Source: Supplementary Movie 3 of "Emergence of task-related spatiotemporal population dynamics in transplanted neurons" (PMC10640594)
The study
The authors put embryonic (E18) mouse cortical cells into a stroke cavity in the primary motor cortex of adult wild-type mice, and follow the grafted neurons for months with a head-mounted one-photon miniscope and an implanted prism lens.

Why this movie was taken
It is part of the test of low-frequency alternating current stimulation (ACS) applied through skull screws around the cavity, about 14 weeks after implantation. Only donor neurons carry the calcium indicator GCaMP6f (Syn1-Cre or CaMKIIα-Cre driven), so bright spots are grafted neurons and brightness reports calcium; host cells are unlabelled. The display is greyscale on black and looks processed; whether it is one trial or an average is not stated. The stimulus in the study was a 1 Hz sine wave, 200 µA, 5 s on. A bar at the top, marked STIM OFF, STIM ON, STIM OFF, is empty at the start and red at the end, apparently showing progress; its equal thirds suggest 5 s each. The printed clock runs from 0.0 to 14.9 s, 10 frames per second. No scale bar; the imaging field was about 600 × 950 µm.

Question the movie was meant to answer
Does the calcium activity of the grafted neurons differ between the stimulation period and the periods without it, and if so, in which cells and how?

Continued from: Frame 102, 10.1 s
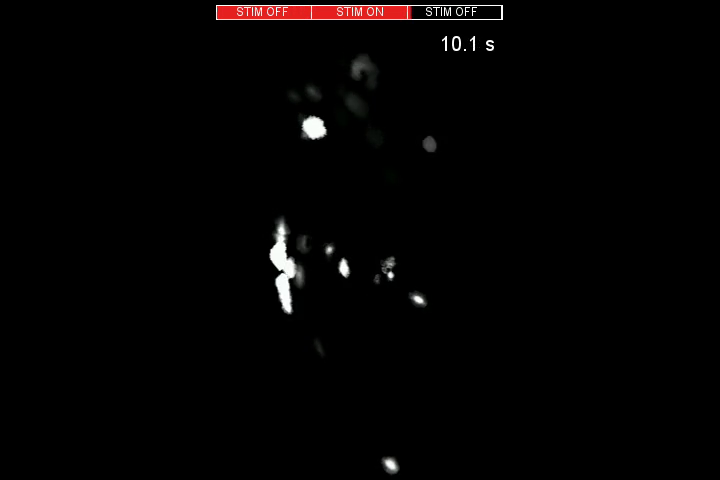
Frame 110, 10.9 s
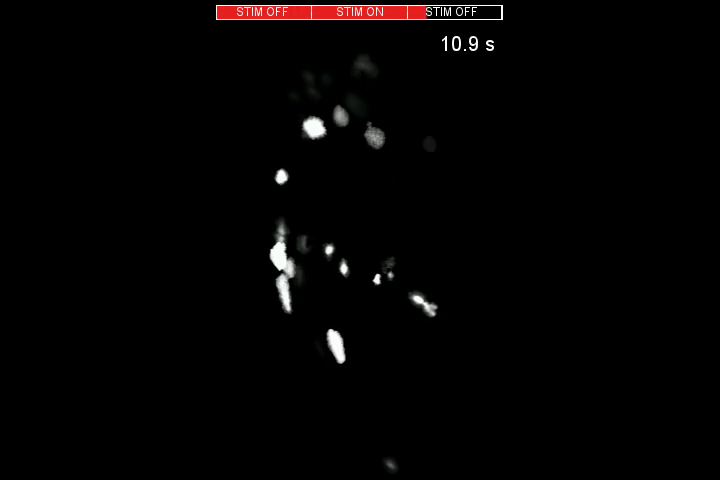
With the current off, the graft's firing spreads beyond the middle group in staggered onsets, rather than as one rebound volley. An upper-group oval neuron rises at 10.2 s, so that group's quiet was brief. By 10.4 s a large elongated neuron beyond the middle group goes from dark to saturated and the small neuron that lit apart from the 10.1 s burst gains further. By 10.7 s a small neuron between the upper and middle groups saturates, as the lower-edge neuron and a small cell beside the textured one fire. At 10.9 s the slender neuron and its touching neighbour flare together as the oval cell refires, which suggests shared input.

Meanwhile the 10.1 s burst is clearing at cell-specific rates: its smaller touching cell apparently refires by 10.4 s before fading, while the large neuron stays mostly saturated.

Onsets spread over 0.8 s weaken a simple rebound at current offset, though synaptic relay could stretch one. Renewed spontaneous bursting fits at least as well. The graft clearly does not need the ongoing field to recruit many neurons, so stimulation cannot be read as a simple on-switch. The large elongated cell and the small neuron between groups had also fired before stimulation but not during it, so a few cells may have been held quiet.

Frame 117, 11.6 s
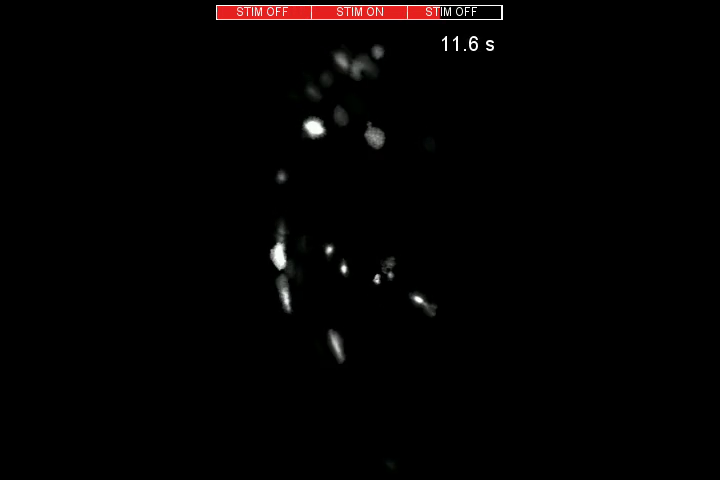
About 1.5 s after the current should have stopped, the graft's firing moves back to the upper group while the cells recruited since 10.1 s mostly clear calcium. One part of the top-edge cluster rises modestly at 11.0 s, and a small dark cell above it flares by 11.2 s, then fades quickly, as it did after its earlier, smaller events. Between 11.1 and 11.4 s an oval cell beside the cluster, two fainter cells below it and the lower-edge neuron all brighten. The cluster rises again at 11.6 s. Shared synaptic input is plausible, but the drive is selective, since the adjacent oval cell only fades.

The lower-edge neuron rose at 10.7 s, so it refires after about 0.7 s with no field to pace it. This weakens my suggestion that its earlier rises followed the 1 Hz cycle.

Elsewhere, the textured cell gains at 11.1 s and the small round neuron at its edge starts to rise at 11.6 s. The large elongated neuron and the slender cell's neighbour decline smoothly. Grouped firing that shifts between regions thus persists without current, consistent with spontaneous network bursting, although a lasting after-effect is possible.

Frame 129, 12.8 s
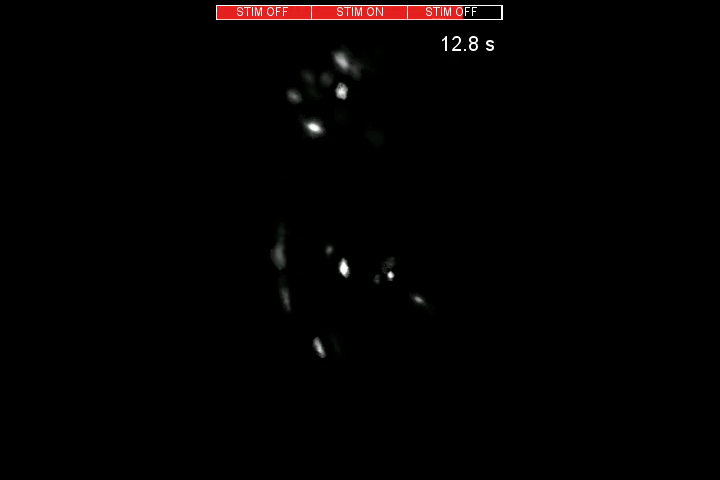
The graft keeps firing in small, shifting groups two to three seconds after the current should have stopped, while the neurons of the 10.1 s burst clear their calcium. The elongated middle-group cells decline smoothly without refiring, so that burst was not the start of sustained excitation. The large round neuron in the upper group, saturated since early stimulation, finally leaves saturation by 12.6 s. The far neuron fades to dark.

New onsets are staggered. The small round neuron at the edge of the textured cell saturates by 11.8 s and starts to fade after 12.4 s, while its neighbours barely change, supporting a separate cell. The narrow neuron beyond the middle group lights by 12.0 s, rises again at 12.3 s and then fades, beside the large elongated cell, which only dims. In the upper group, two small cells rise by 12.2 s, then the leftmost neuron at 12.3 s and an oval cell beside the top-edge cluster by 12.4 s.

A small neuron near the middle group flares at 12.7 s, and an upper-group cell roughly 350 µm away follows at 12.8 s. Shared long-range input could link them, but so could chance. Silence after stimulation is clearly not the rule; spontaneous bursting remains the simplest reading.

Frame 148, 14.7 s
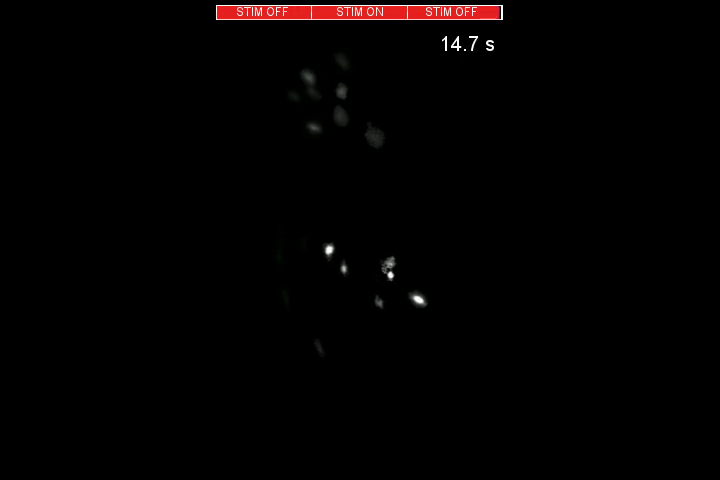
The grafted neurons end the record still firing singly and in loose, shifting groups, as they did before stimulation. The lower-edge neuron beside the upper group fires by 13.0 s, partly clears its calcium, then fires more strongly by 13.8 s. The egg-shaped neuron goes from dark to bright in steps by 13.4 s, then loses about half its signal every 0.5 s, as after its earlier events. The slender neuron also refires by 13.4 s and gains again by 14.7 s.

By 14.4 s, the upper-group cell that seemed paired with a distant neuron at 12.8 s refires, but that partner keeps dimming while a different cell near it had saturated at 14.2 s. This weakens a fixed long-range link; changing network input or chance fits better. The elongated cells of the 10.1 s burst fall nearly dark, with no second volley.

About ten to twelve cells are bright now, as before stimulation began its rise, against 33 at 5.9 s. The strongest candidate for a stimulation effect is therefore that early recruitment together with the cells it left saturated for seconds. Its start at the boundary and the lively activity in both unstimulated periods leave the cause unproven. Repeated trials, compared cell by cell, would be needed.

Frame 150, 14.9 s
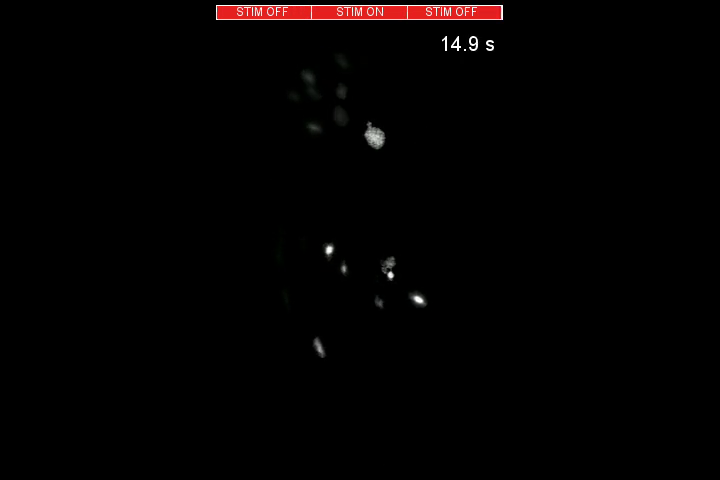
The graft fires once more at the very end of the record, almost five seconds after the current should have stopped. Within one 0.1 s step, the lower-edge neuron beside the upper group and the narrow neuron beyond the middle group, roughly 400 µm away, both jump from dim to bright by 14.8 s. Each has begun to dim by 14.9 s, so neither fired strongly again.

Shared synaptic input, from the host or within the graft, could time both, but these two neurons fired at different times in their earlier events, so chance is at least as likely. The drive is not general: the upper-group neurons near the lower-edge cell keep clearing calcium, and the saturated small neurons beyond the middle group cannot be judged.

Distant cells thus still fire in the same frame long after stimulation, as they did before it. Coincidence alone therefore cannot mark a stimulation effect; it would have to appear in how much each cell fires, or in its timing across repeated trials, which this record cannot show.

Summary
Embryonic cortical neurons grafted into a stroke cavity about 14 weeks earlier report their firing through GCaMP6f: spikes admit calcium, the cell brightens within one or two 0.1 s frames, and the signal fades with a time constant of about 0.35–1.5 s that is fixed for each cell. Such clean decays suggest denoised, model-fitted traces (method in PMC5871355), so fading speed does not report spike number. The graft was active before any current, with single cells and small groups firing (2.2–2.5 s, 4.1–4.8 s). At the STIM ON boundary (4.9 s) about nine of some forty neurons fired within one frame, and recruitment grew to about 33 bright profiles at 5.9 s, first in the upper group and then beyond it. Most cells then cleared calcium, but several stayed saturated for seconds. No similarly broad burst recurred. Small groups fired at 7.2 and 8.5 s, the middle group from 9.7 to 10.1 s, just past the end of stimulation, and staggered cells until 14.9 s. Shared input may time the 4.9 s burst; the smaller groups are no larger than chance allows.

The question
Yes, activity differs between periods, but the movie does not prove that current caused it. Mean brightness of about forty profiles was 49, 111 and 61 (of 255) before, during and after stimulation; 27 were brightest during it. In the study's unstimulated Supplementary Movie 1, sets of forty cells over 15 s gave a middle-to-flanks ratio of 0.55–1.44 (95%) and never the 2.0 seen here. The gain is uneven. The detached neuron fires only during stimulation (5.0, 5.8 s) and stays saturated until about 9.2 s; two cells beside the large round neuron, the slender neuron's neighbour and the larger oval cell also favour it. A minority do the reverse: the large elongated neuron (3.7, 10.3 s) and the small neuron between groups (4.1, 10.6 s) fire only outside it. Visible onsets rise only from 82 to 104, then fall to 72, because saturation hides spikes. I found no 1 Hz locking: phase concentration of onsets is weak (0.15, against 0.04 and 0.12 without current). There is no general silencing or clear off-response (10.0–10.9 s). The rise began at the boundary itself, and this may be one chosen trial or an average.

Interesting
First, the extra calcium is concentrated in some cells while a few go quiet. A 1 Hz field could polarise differently oriented cells in opposite ways, since in models of cortical pyramidal cells the soma and apical dendrites polarise oppositely and reverse with the field (PMC5955601), or host input could excite some and inhibit others. Confidence in the unevenness is moderate, and low in the quieting, which rests on one or two events per cell. Repeated trials with sham current, then silencing of host inputs, would test it.

Second, some neurons keep a high calcium signal for seconds (far neuron 4.1–9.3 s, detached 5.8–9.2 s, large round 5.3–12.5 s). Slow calcium extrusion is unlikely in the first two, because the same cells clear with time constants near 0.5 and 0.65 s at other times. In the far neuron, repeated re-expansion of the unsaturated rim shows sustained firing, which began before the current. In the others, repeated firing or a load far above the display ceiling fits. Unsaturated traces would separate these.

Third, the lower-edge neuron rose at 5.1, 7.2 and 8.2 s, early in the presumed forward half-cycle, but it skipped 6.2 s and later fired at irregular intervals without current. This is weak evidence for loose pacing and chance is quite possible. Many trials with varied starting phase would test it.

